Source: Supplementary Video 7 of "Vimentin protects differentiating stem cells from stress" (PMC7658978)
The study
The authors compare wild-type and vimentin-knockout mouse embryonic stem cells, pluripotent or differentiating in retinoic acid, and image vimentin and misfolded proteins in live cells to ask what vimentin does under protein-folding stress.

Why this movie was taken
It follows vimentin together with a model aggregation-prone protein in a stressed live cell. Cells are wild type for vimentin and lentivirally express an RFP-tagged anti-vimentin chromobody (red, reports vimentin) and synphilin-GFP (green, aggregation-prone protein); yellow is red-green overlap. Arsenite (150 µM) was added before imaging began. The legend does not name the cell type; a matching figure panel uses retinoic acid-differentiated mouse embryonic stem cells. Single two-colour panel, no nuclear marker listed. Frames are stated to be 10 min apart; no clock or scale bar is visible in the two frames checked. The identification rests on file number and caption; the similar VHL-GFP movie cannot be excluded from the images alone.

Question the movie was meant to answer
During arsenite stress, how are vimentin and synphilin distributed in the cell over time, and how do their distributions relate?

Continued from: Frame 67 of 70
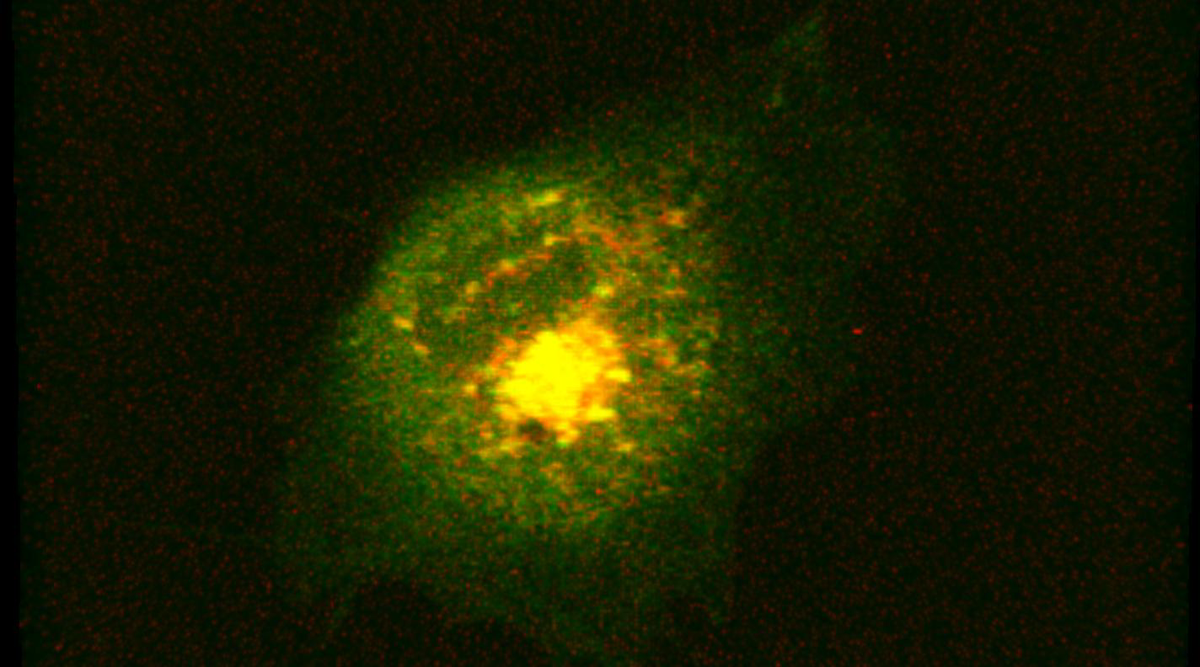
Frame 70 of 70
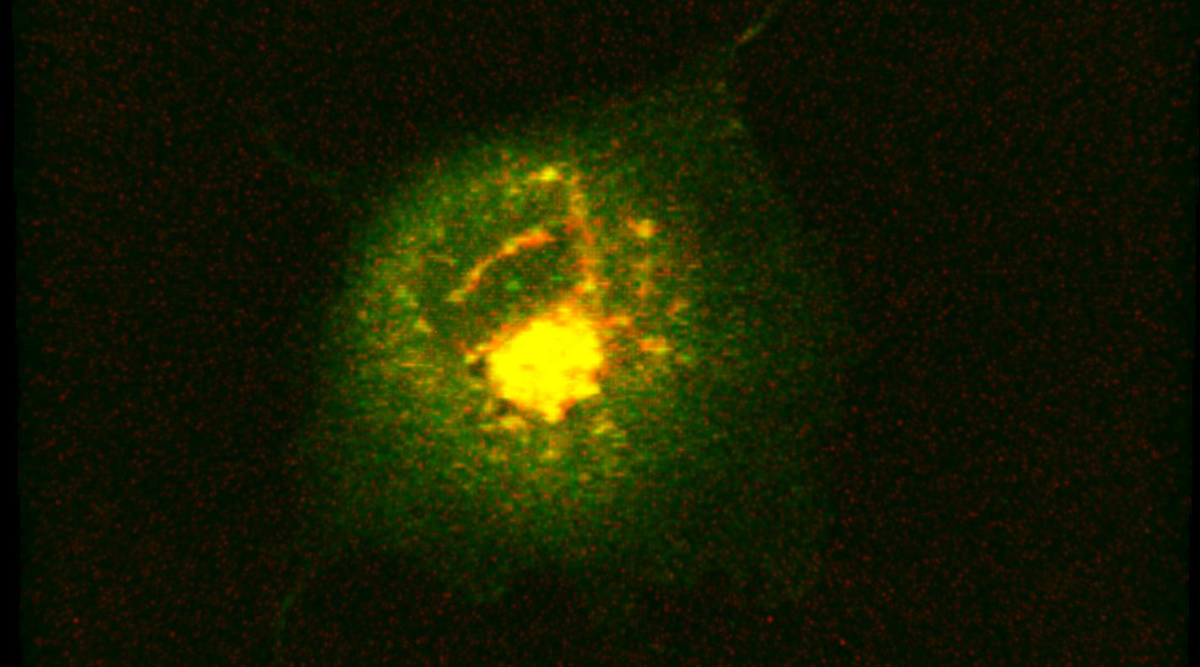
Over the last 30 minutes, to 640 minutes, the cell smooths its collecting site. The mass carrying synphilin and vimentin becomes rounder without shrinking, and its ragged vimentin-rich fringe shrinks to a border mainly on the nuclear side, although saturation still hides how the two proteins are arranged inside.

Vimentin also becomes more continuous around the probable nucleus. The strand from the mass to the nuclear-edge focus now extends as an arc to a deposit on the far side. The line across the nucleus rejoins into a smooth, vimentin-rich bundle, so the beading at 610 minutes was not lasting breakup. Filaments probably rebundled or tightened, though a focus shift could contribute. The small synphilin spot with little vimentin still persists over the nucleus.

Lamellae still withdraw and spread. In this cell, both proteins were enriched beside the nucleus from the start; the first lasting synphilin foci appeared as vimentin began to concentrate further, and the bulk of synphilin accumulated later, inside the vimentin mass. Both ended in one aggresome-like deposit, with small outliers remaining. That order fits vimentin organizing the site but does not show it is required.

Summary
Arsenite damages protein thiols and disturbs folding. In other cells, synphilin aggregates can be gathered near the centrosome in a vimentin cage (PMC3527391), and vimentin's single cysteine lets its network respond to oxidants and supports aggresome formation (PMC4458873). This cell begins with mostly diffuse synphilin, and with both proteins already enriched beside the probable nucleus. An outward vimentin strand persists variably and is lost from about 180 minutes. Juxtanuclear vimentin then rises from about three to four times the cell-body level and forms a compact mass by 300 minutes.

The first lasting synphilin foci, one beside the vacuole-like compartments and one at the nuclear edge, appear from about 180 minutes. Three inner foci are distinct within the mass by 300, cluster by 450, and become inseparable in a larger deposit by 530. Outlying deposits carrying both proteins reach its margin by about 600 minutes, and by 640 the deposit is smooth and rounded. From about 410 minutes on, synphilin signal outside the deposit falls by roughly a fifth while whole-cell signal falls only about 6%, so capture explains the dimming better than bleaching does. The cell keeps remodelling its lamellae throughout, so it remains active while building this aggresome-like site. Microtubules, dynein and the centrosome are unmarked, so the transport mechanism is inferred. Times assume 10 minutes between the 65 distinct images, because five of the 70 frames are exact repeats.

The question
Partly answered. Both proteins are enriched beside the nucleus from the start (frame 1). The first synphilin foci become persistent as vimentin begins to concentrate further (frames 20–24), so neither clearly precedes the other. The bulk of synphilin follows: vimentin compacts first (frames 24–33) while synphilin's haze there stays nearly level, then foci cluster and synphilin fills the vimentin mass (frames 33–58). Both end concentrated in one deposit with small outliers (frames 58–70). Their overlap is incomplete: the nuclear-edge focus begins outside the dense vimentin.

Saturation hides whether vimentin surrounds or permeates the final core, and overlap does not show binding. One cell cannot show that arsenite causes the change or that vimentin is required. A companion movie with the same two reporters, whose legend mentions no arsenite, already has synphilin bodies beside the nucleus with vimentin around them, so such sites may not depend on arsenite. The identification as synphilin also rests on the caption.

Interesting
The nuclear-edge synphilin focus recurs from about 180 minutes and long stays outside the dense vimentin; a vimentin strand reaches it from about 580 and is a continuous arc by 640. It may be a separate quality-control site. I am confident it persists, but unsure of its identity. Chaperone and nuclear-envelope markers with three-dimensional imaging would test this.

A line carrying both proteins crosses the probable nucleus from about 460–480 minutes and becomes a smooth, vimentin-rich bundle by 640. Vimentin-rich bars also lie over the nucleus in the companion arsenite movie with VHL. The line could occupy an envelope groove and strain the nucleus. It is clear, but its depth is not. Lamin labelling with optical sectioning would locate it, and acute vimentin disruption would show whether any groove relaxes.

The probable nucleus starts with synphilin signal equal to nearby cytoplasm but is about a tenth lower by 300 minutes. Stress may promote export or cytoplasmic retention. My confidence is low, because cell thickness and focus change. Nuclear-marked confocal stacks, free GFP controls and export inhibition would distinguish these.

